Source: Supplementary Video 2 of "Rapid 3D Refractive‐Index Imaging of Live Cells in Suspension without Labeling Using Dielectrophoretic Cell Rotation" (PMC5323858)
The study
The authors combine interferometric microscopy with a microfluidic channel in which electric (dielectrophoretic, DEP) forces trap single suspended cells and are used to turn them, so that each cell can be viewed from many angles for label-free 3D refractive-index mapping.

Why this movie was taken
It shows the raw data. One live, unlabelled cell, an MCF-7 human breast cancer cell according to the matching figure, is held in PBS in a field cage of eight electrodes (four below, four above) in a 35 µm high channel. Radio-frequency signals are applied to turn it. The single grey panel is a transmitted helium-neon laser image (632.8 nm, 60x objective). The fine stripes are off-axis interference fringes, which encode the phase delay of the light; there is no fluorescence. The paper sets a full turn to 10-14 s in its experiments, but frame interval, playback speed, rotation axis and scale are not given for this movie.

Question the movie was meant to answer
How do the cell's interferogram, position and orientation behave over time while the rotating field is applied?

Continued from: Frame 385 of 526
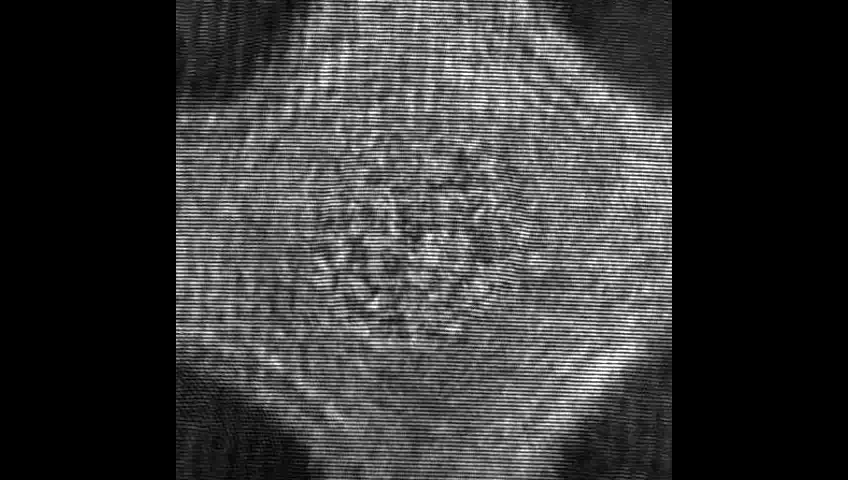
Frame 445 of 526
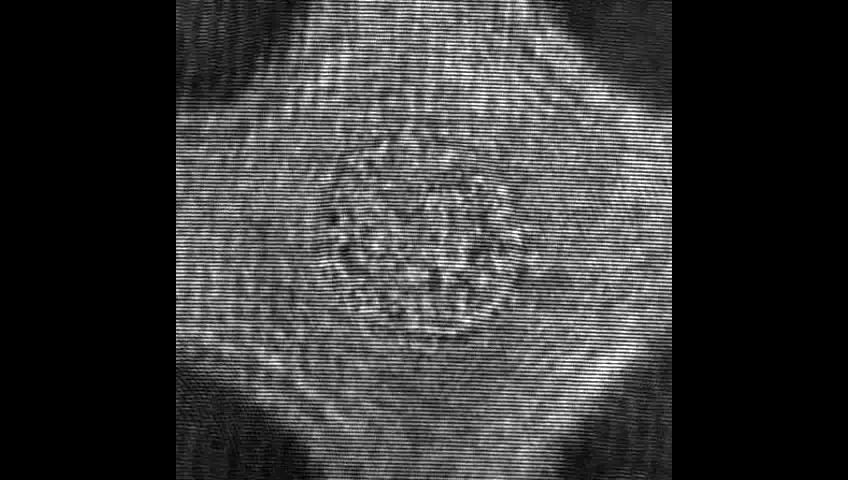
The cell keeps turning about its new axis, from upper to lower edge, and passes from a ragged, diffuse profile into a compact, nearly circular one. The dark patch followed earlier continues sideways until about frame 405, when it lies roughly three-fifths of the way from the centre to the rim. It then slows and recrosses the cell as a fainter mark at much the same height. Material carried round a circle would do this: it is probably sharp on one face of the cell and out of focus on the other, although which face lies nearer the viewer is not recorded.

The edge is poorly defined around frames 395-405; one upper shoulder then sharpens, followed by the opposite shoulder and the lower flank by about frame 425. By frame 445 a crisp lower arc and thin upper arcs enclose most of the cell. Its width narrows by about 2% before partly recovering, so an irregular body turning a rounder aspect into view, probably with some axial shift improving edge focus, is likelier than active cortical rounding or volume loss.

Another dark patch near mid-height, inside one side margin, is strongest around frames 405-425 and recurs in almost the same place. It sat there before the axis changed, so it is probably stationary speckle. The cell wobbles sideways by up to about 4% of its diameter, but the trap still holds it near the centre, with no evident bleb.

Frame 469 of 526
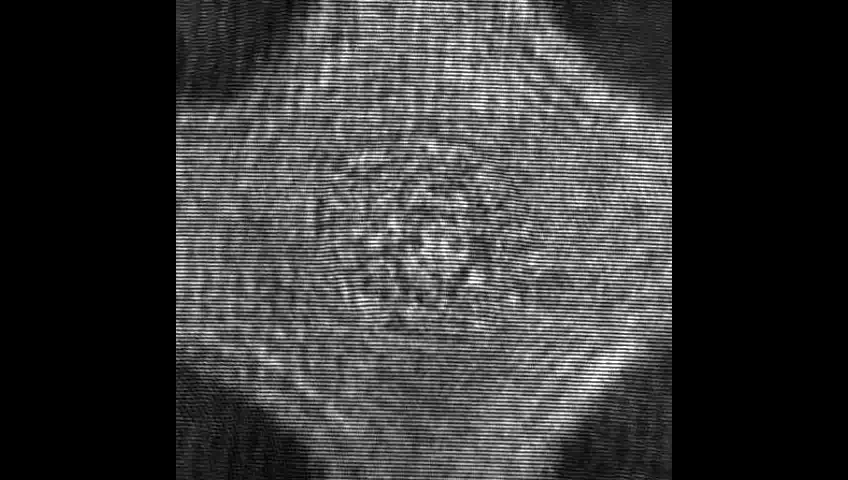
The cell turns out of its compact, clean-edged profile into a broader one while the trap keeps it near the centre. Its width grows by about 2-3% to its widest so far, while its height falls by about 1%. With the axis running from upper to lower edge, width is the dimension that should now vary, and the cell was last broad near frame 390, about half a turn ago at the earlier rate. An irregular, fairly rigid body therefore explains this better than swelling.

Its crisp lower arc persists on one flank until about frame 457, then fades over the next eight frames or so, and by frame 469 much of that side has a diffuse margin, perhaps with a slight axial shift in focus. As the arc fades, smoother, tilted fringes border that flank outside a coarser centre, probably where the cytoplasm thins and has fewer strong scatterers.

The faint mark recrossing the cell moves on toward the flank opposite the one it reached near frame 405, still at nearly the same height, which supports the new axis. The dark patch near mid-height, inside the flank with the fading arc, stays almost in place as its surroundings change, and is probably stationary speckle. No bleb is evident.

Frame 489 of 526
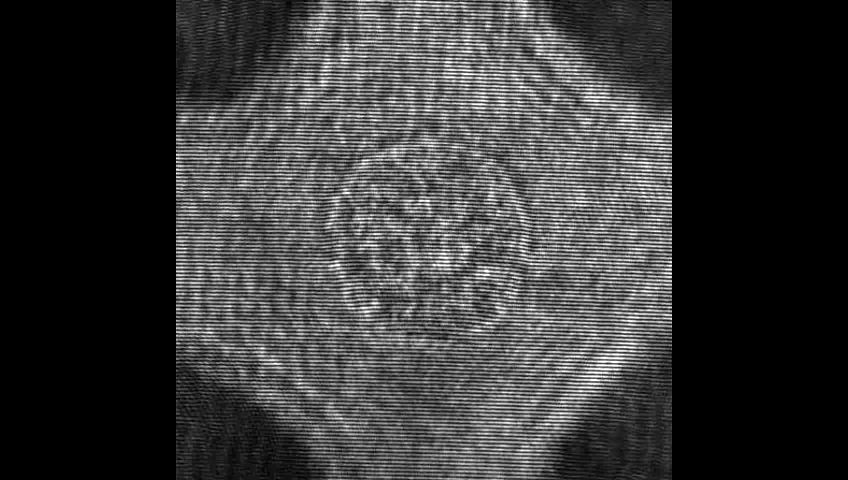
The rotating cell turns a rounder, more sharply bounded profile into view while the trap keeps it centred. One upper shoulder forms a bright rim by about frames 476-479, the opposite shoulder and side margin follow by 486, and by 489 a thin rim encloses most of the cell, leaving its lowest part faint and slightly further out. The width narrows by about 4%, so the broad aspect is turning out of view, probably with some axial shift sharpening the rim; swelling or cortical rounding is less likely.

The cell is also completing about one turn around its upper-to-lower axis. The mark that had been recrossing it reaches the far side of its path near frame 480, roughly 75 frames after the opposite turning point, and the broad distribution of phase delay begins to resemble that about 150 frames earlier. The rate is therefore close to that about the first axis. A second dark patch, in the upper half, crosses from near the middle toward one side from about frame 475 without climbing, as this axis requires.

A nearly circular profile was last seen about 44 frames ago, far less than a turn, so the cell looks round from more than one angle. The dark patch inside one flank fades after about frame 472; it was probably speckle. No bleb is evident.

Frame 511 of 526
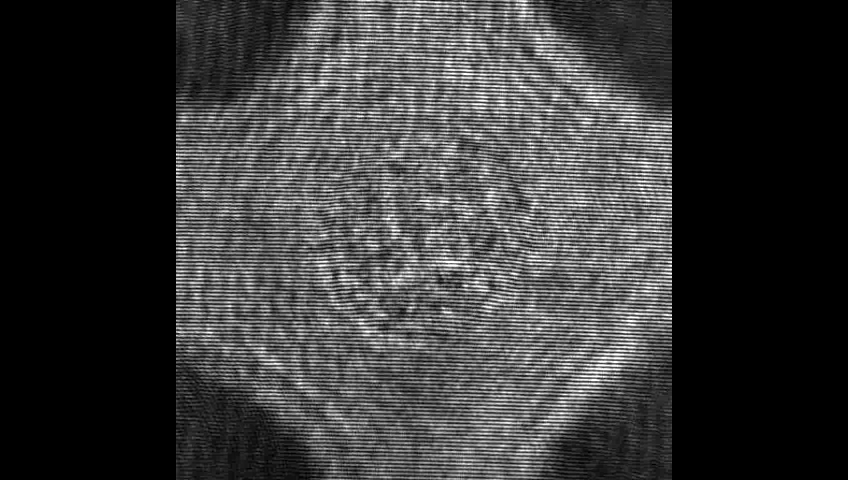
The cell keeps turning about its upper-to-lower axis and loses its sharply bounded profile again, while the trap keeps it centred. Fresh contents replace the interior, and the marks that can be followed move sideways. The dark patch in the upper half goes on toward the side margin, by roughly a seventh of the cell's diameter, and fades near the rim around frames 500-504, where its circular path turns along the viewing direction. Another, low on the other side, becomes distinct by about frame 500 and keeps nearly the same height. Neither climbs, which is what rotation about this axis predicts; whether the moving material is on the near or far side, and so the sense of rotation, remains open.

The cell's lower edge sharpens briefly around frame 493 as the rim begins to break up. By frames 500-504 the side margin and upper shoulders are diffuse and only one lower flank stays crisp; by 511 that flank is fragmenting too. The cell's width recovers by about 1% with no gain in height, so a broader aspect is starting to turn back into view. Slight axial bobbing or tilt may add to the change in edge focus, whereas swelling is unlikely.

Smooth, tilted fringes border the opposite lower flank from about frame 500, probably through thinner peripheral cytoplasm with few strong scatterers. No bleb is evident.

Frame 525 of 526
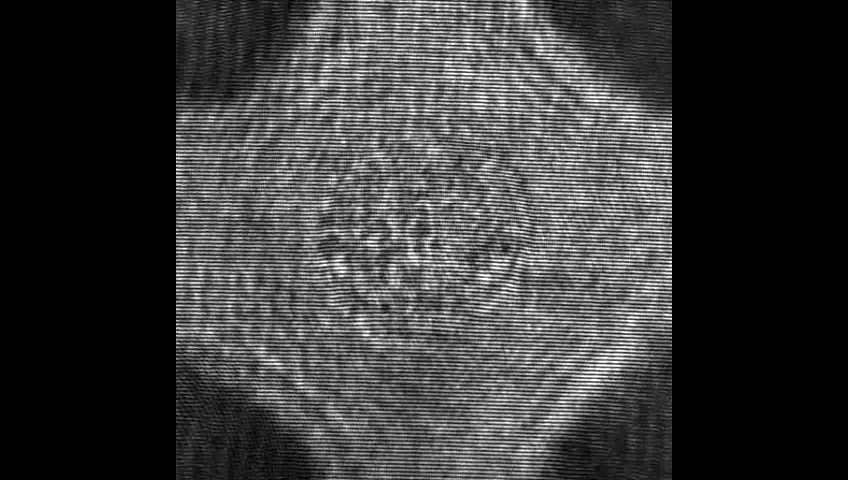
The cell is still turning about its upper-to-lower axis, and the trap still holds it near the centre, as the movie ends. Its central texture is remade within a few frames while the fringes in the surrounding PBS barely change. The side margin on one side brightens into short streaks around frames 516-518. The lower flank opposite, bordered by smooth, tilted fringes in my last note, then forms a bright, crisp arc by 520, which breaks up by 523-525. The cell widens by about 2% at constant height, so its broader aspect is coming round again, as it did about 60-75 frames ago; uneven surface or peripheral cytoplasm turning through the profile fits better than swelling.

A dark patch just inside that flank appears by 523 and stays almost in place, while a bright spot at the lower edge opposite holds still throughout. Both could be speckle or edge diffraction.

Across the movie the cell makes a little over two turns about a side-to-side axis, switches near frame 326, and makes about one and a third turns about an axis at right angles, each turn taking roughly 150 frames. The sense of rotation is not recorded, because near and far contents are superimposed. Its outline ends with the same area as at the start and no bleb is evident, so the cell shows no visible sign of damage from the field.

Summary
A single suspended MCF-7 cell is held by radio-frequency fields, probably by negative DEP pushing it toward the field minimum. Torque from the rotating field, balanced by viscous drag, would then turn it (PMC6752768). Its dry mass delays light relative to PBS, so fringes bend where the cell lies.

The cell first rolls about a side-to-side axis across the view. Its interior repeats every 149 frames or so (frame 101 matches 250; 171 matches 320), giving a little over two steady turns. Near frame 326 this rotation stops and a new one begins about an axis at right angles, from upper to lower edge; contents then travel sideways (345-405, 475-503). About one and a third turns follow, at nearly the same rate. While the first axis holds, the cell's height varies by about 8% twice per turn (longest near 21, 103, 180, 250 and 323), then its width varies instead. Summed phase delay, a measure of dry mass, stays constant within about 2-3%. The cell ends (525) with the same outline area, displaced by about a twenty-fifth of its diameter. No bleb is evident, which argues against gross damage but does not test viability.

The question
The movie answers most of it. Position: the cell stays between the electrodes throughout, with shifts up to about 5% of its diameter, including a sideways lurch of about 4% as the axis changes. Interferogram: interior patterns are remade within a few frames while the PBS fringes stay nearly constant, and they recur once per turn. A stationary speckle pattern also shows through the cell; a dark patch at mid-height (161, 319, 425) belongs to it. Orientation: it advances steadily, first about one axis and then about the perpendicular one, as in the ROTx and ROTy steps of the authors' device movie. The half-turn view resembles a mirror image, as each axis requires. The sense of rotation is unresolved because transmitted light superimposes near and far halves. Only frame numbers are available; if a turn took the paper's 10-14 s, a frame would last about 0.07-0.09 s.

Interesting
First, the cell behaves as a slightly elongated, nearly rigid body: outline and contents return together after each turn about the first axis (high confidence). Cortical tension probably keeps the shape. Repeating several turns with and without blebbistatin, and reconstructing the shape each time, would show how much the cortex contributes.

Second, the axis changes within a few frames with no visible lasting harm to the cell. A new phase pattern on the electrodes is the likely cause, but the signals are not shown; recording them with the images would test this. Two perpendicular axes would also supply viewing angles that one axis misses in a refractive-index map.

Third, smooth, tilted fringes border a lower flank outside coarser texture (215, 385, 469, 511), and the edge sharpens and blurs repeatedly. Organelle-poor peripheral cytoplasm and slight axial bobbing could explain these. My confidence is low, because the fringes lie on much the same flank under both axes, so the curvature of any round cell may suffice. Numerical refocusing, organelle dyes and a rotating uniform bead would separate these causes.

